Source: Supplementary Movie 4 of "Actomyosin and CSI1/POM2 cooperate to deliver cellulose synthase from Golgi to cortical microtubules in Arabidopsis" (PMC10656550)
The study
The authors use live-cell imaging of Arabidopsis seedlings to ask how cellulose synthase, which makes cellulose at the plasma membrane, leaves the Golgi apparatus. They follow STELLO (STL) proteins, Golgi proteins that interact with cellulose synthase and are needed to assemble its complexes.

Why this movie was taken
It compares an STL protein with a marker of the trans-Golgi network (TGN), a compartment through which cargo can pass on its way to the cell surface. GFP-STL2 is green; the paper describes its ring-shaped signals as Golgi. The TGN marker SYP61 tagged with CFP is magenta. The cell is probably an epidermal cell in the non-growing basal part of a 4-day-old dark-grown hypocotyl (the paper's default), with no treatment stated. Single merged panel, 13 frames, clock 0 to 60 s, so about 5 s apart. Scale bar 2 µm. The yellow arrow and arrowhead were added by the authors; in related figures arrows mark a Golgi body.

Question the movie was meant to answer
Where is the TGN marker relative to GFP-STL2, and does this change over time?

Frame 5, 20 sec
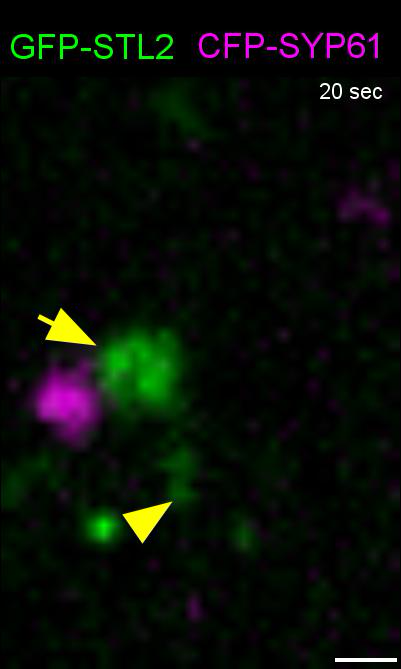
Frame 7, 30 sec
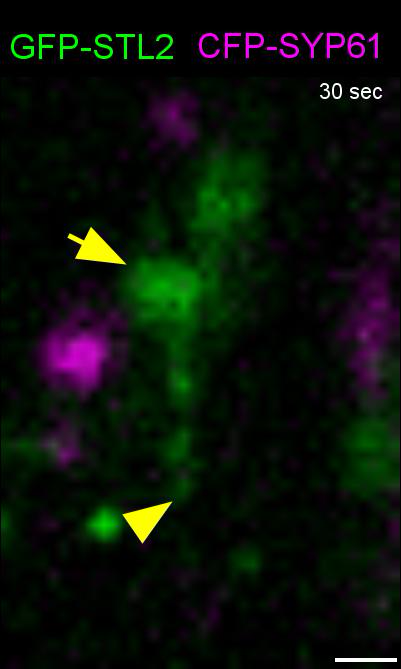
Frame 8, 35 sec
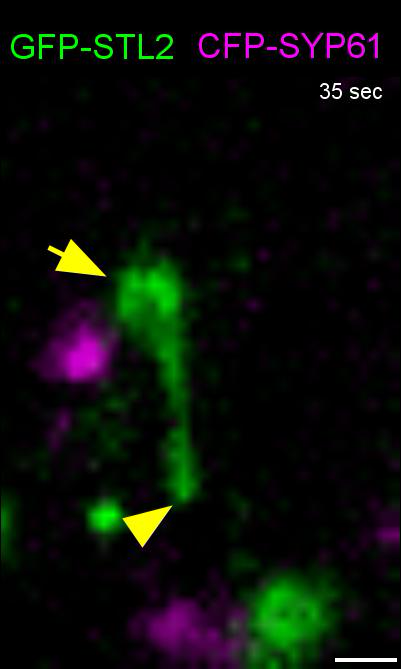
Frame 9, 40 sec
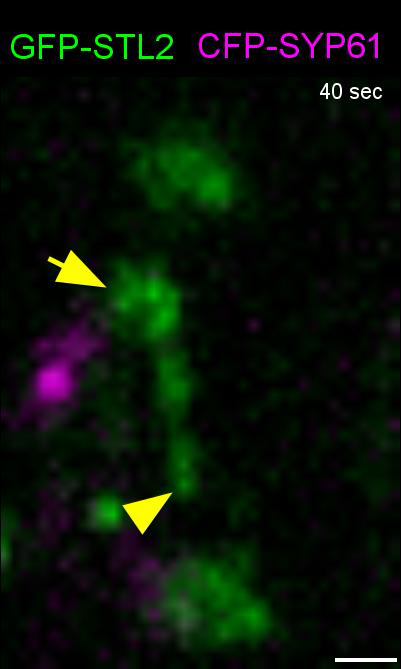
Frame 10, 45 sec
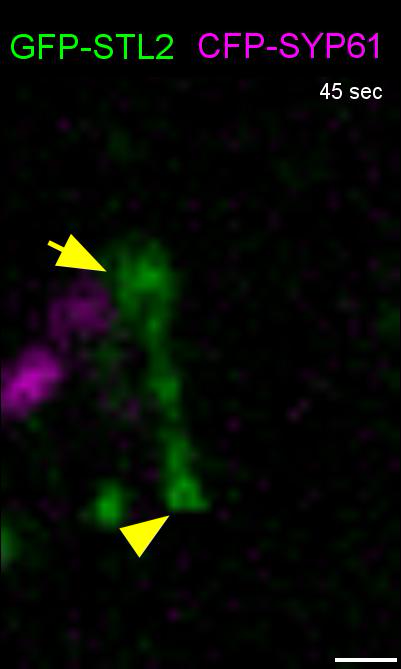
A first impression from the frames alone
A Golgi pulls out an STL2 tubule, apparently loses it, and leaves a small STL2 compartment without clear SYP61. Frames: the STL2 tubule is visible from 15 s, its reach from stack centre grows from about 4.5 to 7.5 µm, and from 50 s no strand is visible while a small STL2 body stays near the old tip for 10 s. SYP61 is not seen on tubule or remnant except for one patch at 25 s. Knowledge: cargo is generally thought to leave plant Golgi from the trans face and TGN. Inference: Golgi membrane can be left behind as a compartment by pulling and scission, without passing through a SYP61-positive TGN. The break falls between frames, and cellulose synthase was not imaged.

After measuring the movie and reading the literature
Moving Golgi leaves behind a small membrane piece
In one plant cell, a moving Golgi body draws out a thin membrane tail that vanishes between two frames and leaves a small fragment with no sustained TGN marker, which is the event the source paper itself reports.

What this movie cannot test comes first. It has no microtubule, CSI1 or cellulose synthase label, no second TGN marker and no depth, and the break falls between frames. Anchor, cargo and scission are therefore inferred here, and the movie holds one event.

The first reader saw that event correctly. A Golgi body labelled with GFP-STL2 moves up the field while a thin tail stays nearly fixed at its far end. The tip stays within about 15 pixels over seven frames, while the reach from the stack centre grows from 136 to 233 pixels, with one dip. Between frames 10 and 11 the stack jumps away, the shaft falls to background, and a compact body stays near the old tip for the last three frames. Faint signal was already at the site in frame 3, at about half the later brightness, and Golgi signal covered it in frames 1 and 2. A small earlier compartment acting as the tether is not excluded.

The TGN marker SYP61 sits beside the stack. On tail or remnant it is not above background in nine of ten frames. The exception, in frame 6, is a patch at the 91st percentile of random positions. One marker in one event cannot show that the whole TGN is bypassed.

Four rupture events in three other movies look the same. Cellulose synthase is in the tail and remnant in Movie 2, the tip lies at a microtubule in Movie 7, and CSI1 marks tail ends in Movie 11. Movie 8 shows retraction instead, and STL2 tails in Movie 3 lack the cis-Golgi marker SYP32. The authors picked these examples, so they give no frequency. Their own count is 42 ruptures in 71 tails, and all 35 tails retract in csi1-3 mutants.

The finding is the paper's central claim. The text cites this movie for the absence of SYP61, and Supplementary Fig. 3d shows this same event. Nothing biological is left as new.

One caution concerns numbers. Supplementary Fig. 3d spaces the same frames 2 s apart, the movie clock 5 s, and its scale bar implies a field about three times smaller. The reader's 4.5-7.5 µm follows the movie bar; the figure bar gives 1.4-2.4 µm, within the tail lengths plotted in Figs 2-4. Golgi size fits neither bar cleanly. The movie bar is probably wrong, so absolute lengths and speeds from this movie should not be used.

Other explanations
1. Thin strand persists out of focus or below detection after 50 s. For: single plane, break not filmed. Against: shaft at 0-12 while remnant and stack stay visible; same end state in 4 events in other movies. About 0.06.
2. Tail retracts into the Golgi and the dot is an unrelated or pre-existing compartment. For: the paper counts 19 of 71 retractions (Movie 8); faint signal of 62-68 at the site at 10 s; remnant offset from the tip. Against: the remnant is near the tip and about twice as bright as the early signal. About 0.06. Milder version, a small pre-existing compartment as the tether: about 0.15, compatible with rupture. Movie 11's CSI1 foci precede some tails, which makes it plausible.
3. Tail carries SYP61-positive TGN. For: the 25 s patch. Against: 1 of 10 frames, below the null 95th percentile. About 0.05. TGN membrane lacking SYP61 is untested.
4. Smear of a moving Golgi. For: blurred Golgi elsewhere. Against: 7 successive frames with a near-fixed tip. Below 0.02.

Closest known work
PMC10656550 (source, opened): the same event, named, counted and modelled. Left as new: nothing biological; only the movie-versus-figure clock and scale mismatch and the one-frame SYP61 patch.
PMC4906169 (opened at searched passages): same STL proteins, Golgi-localized, poor colocalization with TGN markers VHAa1 and SYP43; no tails or ruptures in those passages.
PMC7322076 (opened at searched passages): Arabidopsis Golgi stacks capture and release ER exit sites; different compartment, no Golgi tail in those passages.
PMC5665954 (abstract only): mammalian RAB6 carriers leave Golgi/TGN by motor-coupled fission near microtubules; different organism and cargo.
PMC2685615 (Golgi pausing on microtubules): tried, not available.

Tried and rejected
Bright remnant present beforehand: the only bright early dot is a separate neighbour; a faint one is not rejected. Duplicated frames: none. Sustained SYP61 on the tail: not above background in 9 of 10 frames. Persistent strand: none at the sensitivity that sees the earlier shaft. Literature: five searches; only the source paper matched.

